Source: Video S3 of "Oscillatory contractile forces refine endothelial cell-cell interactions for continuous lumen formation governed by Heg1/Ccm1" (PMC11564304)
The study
The authors film endothelial cells in living, anaesthetised zebrafish embryos while neighbouring vessel sprouts join to form the dorsal longitudinal anastomotic vessel (DLAV). They study cell-cell junctions, the actomyosin cytoskeleton and the formation of the lumen, and the part played by genes related to cerebral cavernous malformation.

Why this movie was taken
It belongs to the basic description of junctions in embryos without a stated mutation or treatment (taken to be wild type), imaged by confocal microscopy from 32 h post-fertilization. ZO1-tdTomato (red) marks cell-cell junctions; in this tissue, junctions can form a ring around a luminal pocket between two cells. Myl9a-GFP (green) is a myosin light chain reporter, used to show where myosin is in endothelial cells. Three panels, judged by colour: left, merge; middle, ZO1-tdTomato; right, Myl9a-GFP. The printed clock runs from 00:00 to 33:30 over 68 frames, which fits min:s with 30 s per frame. No scale bar is visible.

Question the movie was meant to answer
How do the shape of the junctions and the distribution of myosin change over time, and is there any relation between the two?

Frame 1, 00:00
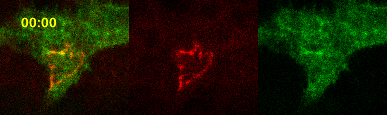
Endothelial cells from neighbouring sprouts are joining to build the DLAV, and where two of them touch they seal the contact with a ring of junction. ZO1, a scaffold that links junctional membrane proteins to actin, marks that ring, which can enclose a pocket of apical membrane, the beginnings of a lumen. Myl9a is a regulatory light chain of non-muscle myosin II, the motor that pulls on actin; in other epithelia and endothelia, myosin along a junction can shorten and straighten it, while myosin pulling from the side can make it jagged. The movie asks whether junction shape changes with myosin placement.

At the start, one nearly closed, roughly triangular ring lies where a tapering stalk, probably the intersegmental sprout, meets the broad cell body extending to both sides. The ring is not uniform: its far side is a smooth, thin arc, while the edge facing the broad part of the vessel is brighter, with a straight stretch beside an irregular, fragmented corner. Myl9a is mostly diffuse in the cytoplasm but concentrates in a line, resolved as two patches, along that straight stretch. That fits local tension there, though one frame cannot show contraction, and Myl9a abundance does not report motor activity.

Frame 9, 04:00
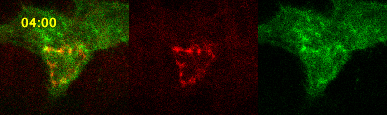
The ring is remodelled over minutes and unevenly while staying at the top of the stalk. The edge facing the broad part of the vessel, straight along only half its length at first, becomes a nearly straight row of ZO1 clusters spanning the ring. The irregular corner still sends a short spur into the vessel at 02:00, but this has gone by 03:30. The ring also widens by about an eighth, mainly because the corner at the end of the straight stretch moves outward. The opposite side loses its smooth bow and becomes straighter and patchier, and the pointed end toward the stalk turns blunt.

Myl9a is rearranged too. Its line along the straight stretch weakens and breaks up, and by 03:30 a bright focus sits at one end of that edge, joined by 04:00 by patches just outside the ring and near the opposite corner. Myosin is therefore probably being assembled and lost in short-lived clusters, as seen along junctions in other wild-type DLAV rings (PMC11550478). The edge straightens while it gets longer, so it is probably being stretched between its corners rather than shortened by its own myosin. Myosin near its ends fits tension along it, but single patches flicker between frames, so cause and effect remain open.

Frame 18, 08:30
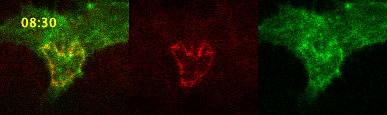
The junction facing the broad part of the vessel folds into the ring. A shallow dip appears at 05:00, is clear by 06:00 and deepens into a V, while the corners stay roughly in place, so the ring becomes heart-shaped. Myl9a takes the same path: from about 06:00 it forms a broken V along the ZO1 clusters, with foci near the corners.

This weakens the earlier idea of tension straightening this edge, because the edge is getting longer even with myosin on it. Its myosin is therefore not simply acting as a shortening cable. Probably actomyosin across the apical patch pulls the middle inward, or the neighbouring cell pushes it; the movie cannot yet separate these, and myosin may gather in response to bending.

The sides toward the stalk behave differently. By 08:30 their ZO1 is more continuous, and one side bows outward with a thin Myl9a line along it. Beside it, the cell margin has drawn in close to the ring and grown small protrusions since 07:00.

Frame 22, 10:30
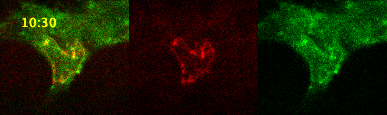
The fold deepens more slowly and becomes lopsided, because its two limbs are remodelled differently and one corner of the ring pushes outward. The corner away from the bowed side advances steadily into the broad part of the vessel, by roughly a tenth of the ring's width in 2 min, so the limb from that corner to the notch gets longer. This limb stays fragmented until 10:00, then by 10:30 is a nearly straight, thin ZO1 line with a fine Myl9a line along it. Straightness and linear myosin appear together within about 30 s, which fits tension along this segment, although stretching by the moving corner could also straighten it. On the limb nearer the bowed side, ZO1 gathers by 09:00 into a short, dense bar that lasts to 10:30, with Myl9a clusters shifting around it.

The advancing corner carries a Myl9a focus with bright ZO1. It may be a site where actomyosin pulls on the junction, or where a bulging apical membrane gathers it. From 09:30, a Myl9a-poor wedge opens just outside the fold. That gives little support to a myosin-rich protrusion pushing in, but a thin or myosin-poor neighbour, or fluid, could still do so.

The Myl9a line on the bowed side fades by 09:00 and partly returns by 10:30, so it too is short-lived.

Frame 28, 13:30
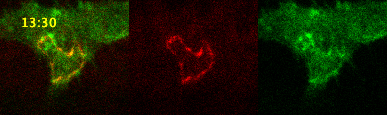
The advancing corner stops moving outward at about 12:00, and its junction then widens into a rounded lobe reaching into the broad part of the vessel. Myl9a rises at this corner alongside the advance rather than ahead of it. It brightens further at 11:00, briefly stretches into a short band at 11:30, and by 12:00-12:30 lies at and just beyond the ZO1 tip. The ZO1 then spreads from a clump into an arch by 13:30, with Myl9a foci around the lobe. Myosin outside the tip may be pulling the junction outward, or a bulge of apical membrane may be recruiting myosin to its rim. Because corner movement and Myl9a climb together, their timing does not choose between these.

At the fold, the separate ZO1 bar merges with the straightened limb by 11:30, leaving a dense notch with a fluctuating Myl9a focus. From about 12:30 the notch starts to move back toward the vessel, so the fold has stopped growing. The stalk-facing edge gains more continuous ZO1, with Myl9a intermittently along it, while the side beneath the lobe becomes gapped, so reinforcement remains local.

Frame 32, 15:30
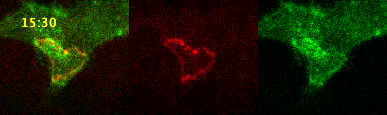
The rounded lobe stops widening and flattens into a narrow, pointed flap as its myosin is redistributed. Foci around its rim merge into a coarse clump at 14:00 and keep rearranging; by 15:30 Myl9a forms a broad, mottled patch across the lobe, down to the notch. This pool across the enclosed surface probably draws the lobe's sides together, as medial-apical actomyosin generates tension across the surface of other epithelia (PMC6424563). A collapsing lobe could also concentrate cytoplasm there, and overlapping membranes would look similar. Pulling from outside the tip alone would not explain the flattening.

The fold opens abruptly at the same time, losing about two fifths of its depth between 15:00 and 15:30 as its limb next to the bowed side shortens. It does so while the Myl9a patch beside the notch is dense, so myosin pooled there is not holding the fold in. At the notch, the dense ZO1 bar shrinks to a compact spot on a beaded limb.

The bowed side straightens to a sharper corner while a fine Myl9a line runs along it at 15:00-15:30. This again pairs linear myosin with a straight junction, consistent with tension. The gapped side beneath the lobe regains a thin, nearly continuous ZO1 line.

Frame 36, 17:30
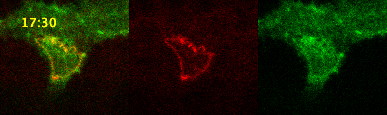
The fold continues to flatten as the junction bordering the broad part of the vessel is redistributed, and the flattened lobe becomes a simple pointed corner of the ring. The notch, already shallow by 16:00, shrinks further to about a tenth of the ring's width, leaving one small hook near the bowed corner. By 17:30 this edge is a serrated row of ZO1 clusters, some lying across its line. Its length along the contour hardly changes meanwhile. That fits uneven sideways pulling, or excess junction left as slack when the fold flattens, which would still have to be taken in.

Myl9a's dense band over the lobe and notch loosens by 16:30 into a weaker pool across the enclosed area, with changing patches near the lobe and notch. This dispersal follows the sharpest unfolding, so it more probably results from the fold relaxing than causes it.

Elsewhere, the side beneath the lobe becomes a smooth, inward-curving ZO1 line that carries a faint Myl9a line, weaker than on the bowed side. The side that had straightened bows out again despite Myl9a along it, with a bright focus at its corner by 17:30. This weakens my pairing of linear myosin with straightness.

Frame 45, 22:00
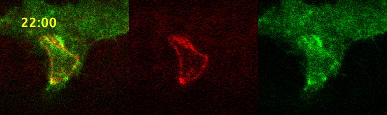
The junction facing the broad part of the vessel shortens and smooths, making the ring narrower. At 18:00 its ZO1 clusters still form a zigzag. By 20:30 they form a straighter, more continuous row, and although the lobe half kinks again at 21:00, by 22:00 it is a dense band joined to a thin, fairly straight limb. The corner next to the bowed side loses its spur and draws inward.

Myl9a lies in two patches along this edge at 18:00, spreads into a broad band by 20:00, and by 22:00 forms a short, thick bar on the vessel-facing side of the ZO1 band, with a weaker line along the limb. This favours my earlier suggestion that the serrations were excess junction being taken in, and here myosin along the edge does accompany shortening, unlike during the fold. Contraction is likely, but junction removal could contribute.

At the stalk-facing corner, dense ZO1 persists and Myl9a strengthens from about 20:00, while foci flicker along the bowed side.

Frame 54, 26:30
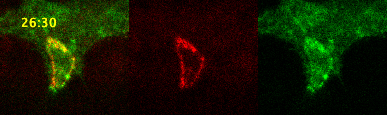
The ring narrows to a half-moon, mainly because its vessel-facing junction keeps shortening, by roughly a fifth, while the other two sides change little in length. The lobe corner draws in toward the bowed side, and that side's corner retreats slightly.

Myl9a tracks this closely. Its thick bar persists on the dense ZO1 band, extends along the thin limb and around the bowed corner at 23:30-24:00, then retreats from the limb; by 26:30 it largely overlaps the band. Such sustained myosin on the one clearly shortening edge strengthens the case for local contraction, although ZO1 could also be compacting as junction is removed.

The side beneath the lobe loses its inward curve and straightens without a clear Myl9a line, so it is probably being repositioned by its corners. Straightness therefore need not mean local myosin. On the bowed side, Myl9a foci come and go, with a bright one near the stalk by 26:30. The junction also withdraws from the nearby cell margin, leaving a cytoplasmic rim with fine protrusions.

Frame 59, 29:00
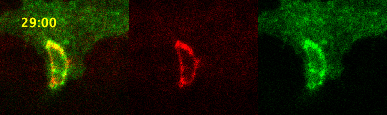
Actomyosin now spans two sides of the ring, and the corner between them is drawn in, narrowing the half-moon to a slim crescent. Myl9a, mostly on the dense ZO1 band at 26:30, extends toward the bowed corner at 27:00 and forms a nearly continuous arc toward the stalk by 27:30. The arc weakens at the corner at 28:00, then returns stronger at 28:30-29:00 as the corner flattens most. Coordinated contraction, like part of a purse string, is probable, though a collapsing luminal pocket could also narrow the ring.

The corner's ZO1 does not all follow: a short spur points outward from 28:00, probably junction lagging behind or still tethered to the neighbour. ZO1 packs into a thick bar at the lobe corner, where Myl9a is also strongest by 29:00, yet stays thin on the myosin-rich bowed side, so the two amounts do not simply match.

Beside the receding corner, the cell margin loses its fine protrusion and becomes a broader, blunt flap.

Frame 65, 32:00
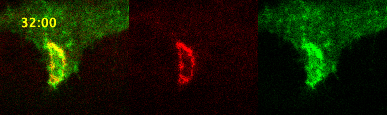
The ring keeps contracting as a whole, losing more than a quarter of its enclosed area in 3 min and becoming slightly shorter as well as narrower, and its myosin spreads from an outlining arc into a pool across the enclosed area. At 30:00 Myl9a still outlines the vessel-facing band, the bowed side and a U around the stalk end. It then fills in between them, most clearly from 31:00, and by 32:00 is a broad mottled patch with a thick, bright bar on the vessel-facing band, while Myl9a elsewhere in the vessel stays level. Purse-string-like tension at the edge is therefore probably joined by pulling across the apical surface, as suggested when the lobe flattened, although crowded membranes in so narrow a ring could also raise the signal.

The outward ZO1 spur shrinks after 30:30 and is gone by 31:30, leaving a smooth corner, which fits lagging junction being taken in or a tether letting go. ZO1 on the bowed side becomes somewhat thicker and beaded, but gains far less than Myl9a does there, so the two amounts still do not match. The side beneath the lobe grows clumpier, perhaps from compaction, and Myl9a rises there too.

Beside the ring, the blunt flap again extends fine protrusions.

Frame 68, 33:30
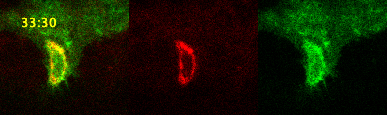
The ring stops shrinking and settles into a smooth crescent, about the same length and perhaps slightly wider, as its myosin shifts back from the enclosed area toward the edge on all sides. Myl9a's thick bar on the vessel-facing band weakens by 33:00. The enclosed area is then dimmer and a line runs down the bowed side, and by 33:30 this forms a nearly continuous arc with the band. The side beneath the lobe, which had shown at most a weak Myl9a line, now carries a distinct one as well, so the junction is outlined almost all round, though a diffuse pool remains inside. The pause as the bar and pool weaken fits both having helped drive contraction, but 90 s could also be just a lull between pulses.

ZO1 becomes more even along the bowed side, and the clumpy side beneath the lobe clears into a thin, continuous line, so its clumps were not lasting compaction. The nearby flap flattens, leaving fine protrusions near the stalk end.

Over the whole movie, myosin accompanies folding, shortening and smoothing at different times, so its placement is related to junction shape, but not by one fixed rule; causation would need perturbation.

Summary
Endothelial cells joining sprouts into the DLAV seal their contact with a ZO1-rich junctional ring, which actomyosin can reshape from its edge or across the apical membrane it may enclose. Here the ring remodels side by side. It starts as a patchy triangle with Myl9a along part of its vessel-facing edge (00:00). From about 05:00 that edge folds inward, making a heart shape by 08:30 with Myl9a along the fold. From about 07:00 to 12:00 one corner advances into the vessel as Myl9a rises there, then widens into a lobe (13:30) and flattens as Myl9a covers it (15:30). The fold opens abruptly at 15:00-15:30, while that pool is still dense, leaving serrated ZO1 by 17:30. From 18:00 to 26:30 the vessel-facing edge shortens and smooths under a Myl9a bar that thickens from about 22:00. Myl9a then extends around the bowed side (27:00-29:00) and fills the enclosed area (32:00) as the ring narrows to a crescent with about two fifths of its 17:30 area. Shrinkage has paused by 33:30, with Myl9a outlining all sides. Probably pulsed contraction drives much of this, but the movie shows myosin abundance, not force, and never shows a lumen directly. In another wild-type movie of this study, a similar ring holding the apical marker Podxl1 shrinks within about 40 min and later enlarges, so shrinkage here need not be permanent.

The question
The movie answers partly. The junction changes from an irregular, fragmented triangle (00:00) through a folded heart (10:30) and serrated triangle (17:30) to a smooth, compact crescent (33:30). Myl9a changes from a short line to shifting foci and pools, then mostly to the ring itself, rising there while the rest of the vessel stays level. The two are related: the clearest case is the vessel-facing edge, which carries the strongest Myl9a and loses about three fifths of its length between 17:30 and 32:00, while the side beneath the lobe loses little. This resembles the myosin hotspots seen with local straightening or constriction in other wild-type DLAV junctions (PMC11550478). The relation is not fixed, because Myl9a also lines the lengthening fold (08:30), the fold opens beside a dense Myl9a pool (15:30), and one side straightens without a clear Myl9a line (26:30). One ring without perturbation cannot establish cause.

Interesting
1. ZO1 appears brighter and more continuous as the ring shrinks (17:30 versus 33:30). Its summed signal dips by about a fifth by 13:30-18:00 but ends close to its starting value, although the ring's contour has shortened by about a third since 17:30. Junctional material is therefore probably compacted, with some recruited, rather than lost. Confidence is moderate, since focus and saturation may contribute. Summing ZO1 through z-stacks and photobleaching it would separate compaction from recruitment.

2. The side beneath the lobe keeps thin ZO1 with only weak or intermittent linear Myl9a for most of the movie, while the other sides acquire strong Myl9a; a distinct line appears there only at 32:30-33:30. The ring may be mechanically polarised until contraction ends, or the reporter may differ between the two cells. Confidence in the asymmetry is fairly high, in its cause low. Mosaic labelling and laser cuts on each side, comparing recoil, would test this.

3. The junction retreats from the cell margin, leaving a cytoplasmic rim with fine protrusions (26:30, 33:30). The ring may therefore contract within the contact while the cell edge keeps exploring or stays attached. Confidence is high for the separation, low for its function. Membrane and actin markers in each cell, with acute myosin or Arp2/3 inhibition, would show whether junction retreat and protrusion are coupled.

